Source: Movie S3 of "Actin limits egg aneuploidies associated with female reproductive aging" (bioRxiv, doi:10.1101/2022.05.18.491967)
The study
The authors use mouse eggs to examine how cohesin, which links sister chromatids, together with the actin and microtubule cytoskeletons, affects chromatid behaviour, in the context of female reproductive ageing.

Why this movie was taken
It introduces the experimental system. A young mouse egg arrested in metaphase II expresses TRIM21 and was injected with a low concentration of antibody against the cohesin subunit Rec8, so that Rec8 is only partly degraded (TRIM-Away; frame label "Rec8 TRIM-Away (Partial)"). No cytoskeletal drug is named for this movie. Chromosomes are labelled with H2B-mRFP (magenta). The grey channel is not explained. Spindle and actin are not labelled. Single panel. Live confocal imaging at 37°C, with z-stacks about 40 µm deep in 1.5 µm steps; the movie is probably a maximum intensity projection, but this is not stated. One frame every 5 min, 37 frames, printed clock 0 to 180 min. Scale bar 10 µm.

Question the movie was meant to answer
Does the arrangement of the chromosomes change over three hours after partial Rec8 depletion, and if so how, when and to what extent?

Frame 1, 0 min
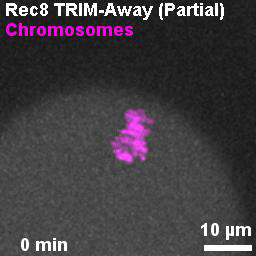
The egg is arrested in metaphase II, holding its chromosomes ready for fertilisation. A mouse egg normally carries 20 chromosomes at this stage, each a pair of sister chromatids joined near the centromeres by Rec8-containing cohesin. Spindle microtubules pull sister kinetochores toward opposite poles, and cohesin resists, so the balanced tension keeps the pairs at the spindle equator. In unperturbed eggs, Emi2 restrains the APC/C, keeping separase inactive until sperm entry triggers anaphase.

Here TRIM21, a ubiquitin ligase, binds the injected antibody and sends Rec8 to the proteasome. The low dose should leave some cohesin, probably approximating the gradual cohesin loss of ageing eggs. The test is whether the remaining links withstand spindle pulling without an anaphase signal.

At the start, H2B-mRFP shows the chromosomes still gathered in one group, about 11 µm long and 5–8 µm wide, just beneath the cortex, where an MII spindle normally sits. They have not split into two anaphase sets. The plate is ragged, though: it is wider at its deeper end, where a gap separates two lobes, and a few arms project sideways. That could reflect early loosening or simply a tilted plate; individual sisters cannot be resolved, and the spindle is unlabelled.

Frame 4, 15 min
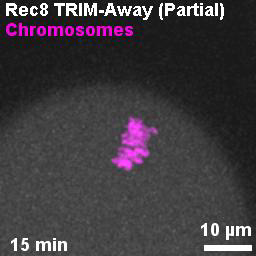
The chromosomes still hold together as one metaphase plate, so the remaining cohesion, balanced against spindle pulling, has been enough to prevent wholesale separation of sisters over these 15 minutes. The H2B-mRFP group stays about 11 µm long, and no chromosomes move apart as two sets. The gap between lobes at its deeper end shrinks by about half by 5 min and has nearly closed by 15 min, although a thinner gap now runs across the plate below its middle. This weakens my earlier idea that it marked early loosening; a tilted plate or ordinary chromosome jostling fits better.

Near the cortical end, one piece of chromatin keeps projecting about 2 µm from the plate's side. It shortens at 10 min and is drawn out again by 15 min, so it is probably a flexible chromosome arm, although a chromatid slipping out of alignment cannot be excluded. The whole plate also shifts 1–2 µm inward as a unit, which could be spindle movement or slight rolling of the egg rather than cohesion loss.

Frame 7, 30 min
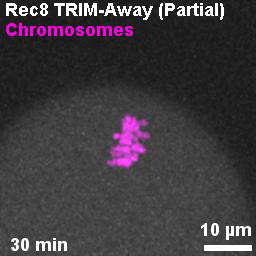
The residual cohesin still holds most chromosomes in a single plate, but the alignment is beginning to loosen at individual chromosomes. The plate keeps its roughly 11 µm length and no two sets form. From 25 min, though, chromatin knobs project from both of its faces, and by 30 min they are more distinct. Midway along the plate, two knobs stand at about the same level on opposite sides, roughly 6 µm apart, while another extends from the deeper end.

Opposed knobs are what one would expect if a few pairs had too little Rec8 left and spindle microtubules were drawing the sisters toward opposite poles. This is probable rather than shown: with centromeres and spindle unlabelled, chromosome arms or a slight turn of the plate could look similar. The earlier projection near the cortical end persists but has not travelled away. The scattered pattern argues against anaphase, in which separase would release all pairs almost together.

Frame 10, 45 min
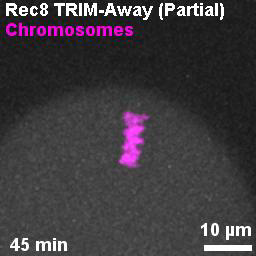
The chromosomes draw back into a tighter metaphase plate, so the residual cohesin still appears able to resist spindle pulling in most or all pairs. The two opposed knobs midway along the plate do not move toward the poles: the one on one face is gone by 35 min, and those on the other shorten more gradually. By 45 min most of the H2B-mRFP band is about 4 µm wide, while its length stays near 11 µm.

My 30 min reading of early loosening now looks too strong, because nothing detached and the chromatin came back. Flexible arms or still-linked pairs stretching and recoiling fit better. Return alone does not prove a surviving link, though: in another egg with the same partial depletion, sisters that had separated came back to the plate. The plate also straightens, so part of the narrowing could come from it turning more edge-on to the view. The projection near the cortical end persists without detaching, and remains the likeliest weak point, though it may still be only an arm.

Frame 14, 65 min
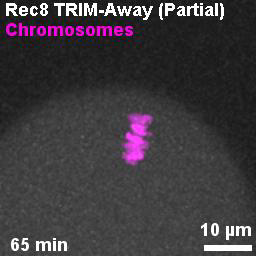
The residual cohesin still keeps the chromosomes in one plate, although the chromosomes are pulled or flex further from the equator than at 45 min. Between 50 and 55 min, finger-like chromatin extends from both faces, and the middle and deeper parts of the H2B-mRFP band widen from about 4 to 6 µm. Several fingers shorten again by 65 min, leaving these parts about 5.5 µm wide. No chromatid detaches or travels toward a pole.

This reversible stretching fits linked pairs or loose arms yielding to spindle forces and recoiling, without showing that cohesion has failed. The plate also shortens by about 1 µm and becomes stepped, with a notch below its cortical portion, so turning of the spindle could account for part of the change.

I called the cortical-end projection the likeliest weak point; that now looks less secure, because chromatin there also extends from the opposite face by 50–55 min, then draws back into a compact group by 65 min.

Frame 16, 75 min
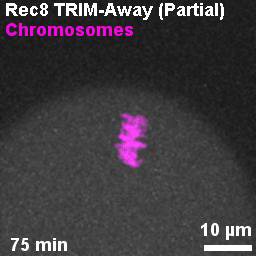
The residual cohesin still keeps the chromosomes in one plate, but spindle pulling, or arms flexing, now spreads chromatin more evenly along it. The narrow, compact group below the cortical end at 65 min loosens, so the cortical half becomes about 5.5 µm wide, and the notch there fills in. In the deeper half, fingers at nearly the same level on opposite faces span about 5.5 µm at 65 min, 6.4 µm at 70 min and 6.8 µm at 75 min.

Such opposed fingers could be one pair whose sisters are being drawn apart as its cohesin yields, but they remain joined through the plate, and similar knobs recoiled after 30 min. Stretching of linked pairs therefore still explains them; only continued poleward travel would favour lost cohesion. The plate also regains its length of about 11 µm, becomes less stepped and shifts about 1 µm sideways, so spindle turning probably contributes to the new outline. No chromatid detaches.

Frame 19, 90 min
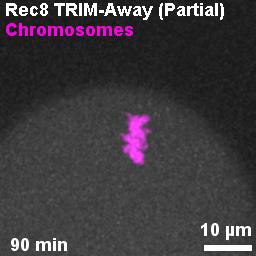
The residual cohesin still holds the chromosomes in one plate, and the opposed fingers I flagged at 75 min fail the test of continued poleward travel. The longer one pulls back into the deeper half within 5 min and stays in. On the opposite face a finger at about that level shortens at 80 min, reaches out again at 85 min and is only a short knob at 90 min, so chromatin there spans about 5 µm instead of 6–7. Repeated reaching and recoil suits a stretched, still-linked pair or flexible arms. It does not exclude a pair with little or no linkage, because in another egg with the same partial depletion separated sisters came back to the plate.

The middle of the plate also bulges at 85 min, and by 90 min two short knobs stand on one face and a small, fainter one on the other. At the cortical end, chromatin forks from both corners from 80 min onward, yet its span stays near 5 µm while the plate just below narrows to about 3 µm. That steady span suggests held tension or splayed arms rather than progressive separation, although gradual cohesin loss there cannot be excluded. No chromatid detaches.

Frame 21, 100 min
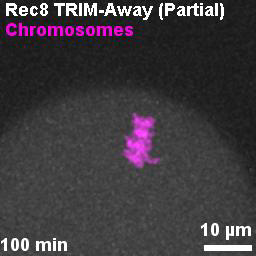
The residual cohesin still holds most chromosomes in one plate, but at its deeper end one piece of chromatin is now being drawn toward one spindle pole, further than anything seen so far. It is absent at 90 min, emerges as a stub of about 1.5 µm at 95 min, and by 100 min is a thin, bent tail about 3 µm long, still joined to the plate. On the opposite face, at a slightly more cortical level, chromatin also reaches outward, so the deeper end spans about 7–8 µm, compared with 5 µm at 90 min.

Continued extension over two intervals is what a pair with failing cohesion might show, its sisters yielding to kinetochore microtubules. However, a long arm swinging outward would look similar, and earlier fingers recoiled. Detachment would favour failed cohesion; retraction would leave the matter open.

Elsewhere the H2B-mRFP band becomes patchier while keeping almost the same length, perhaps because chromosomes are packed less tightly, though plate turning or focus could contribute.

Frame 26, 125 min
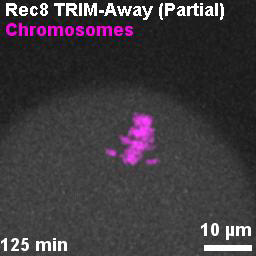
The residual cohesin has now probably failed in one pair: two pieces of chromatin break away from opposite faces of the plate's deeper end, while most chromosomes stay aligned. The tail seen at 100 min is separate by 110 min. Its likely partner draws out on the other side from 105 min and is free by 115 min. Each is a rod about 2–2.5 µm long, as expected for a single chromatid. This makes the swinging-arm alternative I raised at 100 min unlikely, although unlabelled centromeres leave sister identity unproven.

The two then pause rather than travel on toward the poles: their centres stand about 9 µm apart at 115 and 120 min and 8.6 µm at 125 min. Perhaps microtubules or chromosome-arm motors push back against kinetochore pulling, or the spindle's own actin resists the movement; nothing here reports which.

One pair splitting alone argues against anaphase. Another finger extends midway along the plate by 125 min, a possible second weak link, but still attached.

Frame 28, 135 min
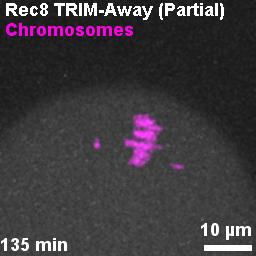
The escaped pair now makes the poleward travel that would be expected after cohesion fails. The two presumed sisters move steadily away from opposite faces of the plate, their centres going from about 9 µm apart at 125 min to 13 at 130 and 17 at 135. Separation at roughly 0.9 µm/min, shared between both, fits kinetochore microtubules pulling each toward its own pole. Spindle turning cannot easily explain a near doubling while the plate keeps its outline. The sister on the same face as the midway finger turns from a rod into a compact dot with a short tail, perhaps swinging round near the pole, though poles are unlabelled.

The remaining cohesin still holds the other chromosomes in an 11 µm plate, so this is not a synchronous anaphase. Midway along it, the finger flagged at 125 min persists, and thin chromatin now reaches outward opposite it, spanning about 7.5 µm. Another knob projects near the cortical end. Both remain attached, so they may be stretched pairs or arms.

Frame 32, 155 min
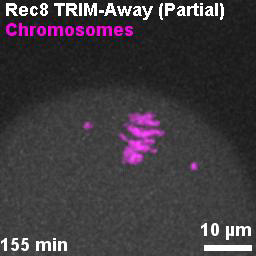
The escaped sisters keep moving poleward, but more slowly, as expected if kinetochore microtubules have nearly finished drawing them to opposite poles. Their separation grows from 17 to about 24 µm, averaging 0.3 µm/min against 0.9 before, with the smallest gain in the last interval. They now sit about 11 and 12.5 µm from the plate's centre, plausibly near the poles, and the second has also become a compact dot, perhaps seen end-on. The line joining them and the plate tilt together by roughly 5–9° and remain nearly perpendicular, so the spindle probably turns as a unit.

The remaining cohesin still holds a plate about 11 µm long, but its chromosomes loosen: gaps open between them, and the middle and cortical parts spread along the spindle axis, from about 6–7 µm tip to tip at 135 min to about 8 µm. The midway finger I flagged draws in by 145 min. A knob there looks nearly detached at 150 min, but is a thinly joined finger at 155. It roughly aligns along the spindle axis with a knob on the opposite face, 7 µm away: a possible second failing pair, though either could recoil.

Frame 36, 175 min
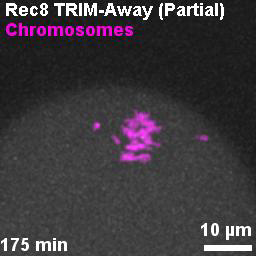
A second chromosome has now probably begun to lose cohesion, on its own and about 45 min after the first, as expected if residual Rec8 fails pair by pair rather than through anaphase. The midway finger flagged at 155 min is free by 160 min, as a rod about 2 µm long and with no more H2B-mRFP than either escaped sister, which favours a single chromatid. It lies about 5 µm from the plate's midline at 165–170 min and slightly nearer by 175, so it does not run on to the pole. No freed partner is visible; an attached finger on the opposite face, roughly in line with it, is a candidate. Displacement of a small, still-linked chromosome remains possible.

The first pair has stopped separating, its distance settling from 24 to about 22 µm, so both sisters have probably reached the poles, where they swivel between dots and rods. They are no longer evenly placed: the one on the third piece's side is now about 9 µm from the plate and the other 13. The line joining them turns about 14°. The plate turns with it until 165 min, then tilts back, so the spindle does not simply rotate as a unit.

The plate stays about 11 µm long, but a gap isolates its deepest band, which widens from about 4.5 to 6 µm into two joined lobes, perhaps another pair stretching under tension.

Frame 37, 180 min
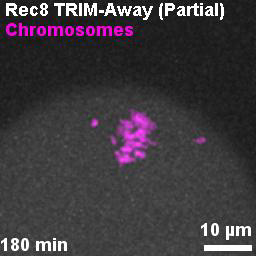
The egg ends the three hours still without anaphase: residual cohesin appears to hold most pairs in a plate about 11 µm long, while failures remain confined to individual chromosomes. The first escaped pair stays about 22 µm apart, consistent with arrest near the poles. The line joining them turns back by about 2–3° and the plate tilts further in that same direction, leaving the plate about 11° from perpendicular to the line. The spindle therefore rocks, or the plate sits askew in it, rather than rotating steadily.

The third freed piece does not travel on; the gap to the plate's midline falls to about 4 µm as the plate shifts toward it. The finger opposite remains attached and goes no further, so its suspected partner is unconfirmed.

At the deepest end, the two lobes become more distinct but stay about 3.5 µm apart. One shifts toward the cortex, so they no longer line up along the spindle axis, and the gap isolating the band partly closes. This weakens my reading of a single stretching pair; neighbouring chromosomes rearranging fits as well.

Overall, cohesion loss looks piecemeal, one pair probably split after 105–115 min and perhaps another near 160, resembling what is thought to happen in ageing eggs.

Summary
The metaphase II egg balances two forces: spindle microtubules pull sister chromatids toward opposite poles, while Rec8-containing cohesin holds them together until separase is activated. TRIM21 removes part of the Rec8, presumably leaving some pairs too weakly linked. From 0 to about 90 min, the chromosomes stayed in one plate about 11 µm long; chromatin fingers stretched out and recoiled, and the plate was tightest at 45 min. From 95 min, chromatin drew out of the deeper end, and two rods came free on opposite faces by 110 and 115 min, probably sisters. After a pause near 9 µm apart, they reached 17 µm at 135 min and 24 µm at 155 min, then settled near 22 µm, plausibly at the poles. Another rod came free midway along the plate by 160 min and went no further than about 5 µm from its midline. Most chromosomes remained in a looser, gapped plate at 180 min, without a synchronous anaphase.

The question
Yes, the arrangement changes, but late and only partly. The frames clearly show most chromosomes still in one plate at 0, 45 and 90 min, two pieces separated from it by 135 min, and a third at 180 min. The plate also becomes patchy, and is broader at 180 min than at 45 min; because it was also broad at 0 min, plate tilt may contribute.

The movie therefore answers how, when and how far the arrangement changes in this egg. It only partly supports cohesion loss as the cause: Rec8, centromeres and spindle are unlabelled, and no control egg is shown. The companion movie of complete Rec8 depletion, in which the whole plate loosens within 20 min and scatters, fits a dose effect, but is one egg. Sister identity is probable for the first pair and uncertain for the third piece.

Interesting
1. The first pair escapes, pauses for about 10–15 min, then separates at about 0.9 µm/min; the third piece stalls too, about 4–5 µm from the midline. Residual linkage, arm-ejecting motors, changing microtubule attachment or spindle actin could hold them; in other cohesin-depleted mouse eggs, disrupting actin speeds chromatid scattering [PMC12618256]. I am fairly sure of the first pause, less of a shared cause. Kinetochore and microtubule labels, with actin disruption or chromokinesin inhibition, would test this.

2. The third piece has no visible free partner. It carries no more H2B-mRFP than either escaped chromatid, which favours a single chromatid whose sister stays in the plate, but a small intact chromosome is possible. Confidence is low; counting centromeres would decide. Nor need it be lost for good: in another partly depleted egg, separated sisters returned to the plate, so the early recoiling fingers here do not prove that links survived.

3. By 180 min the escaped chromatids lie about 9 and 14 µm from the plate's centre, after near-equal distances at 135 min and 11 and 12.5 µm at 155. The plate may be off-centre, or one chromatid short of its pole. Their joining line and the plate turn together until 165 min but then part by about 10°, so whole-spindle rotation cannot explain the end of the movie. Confidence is moderate; three-dimensional tracking with labelled poles would test this.

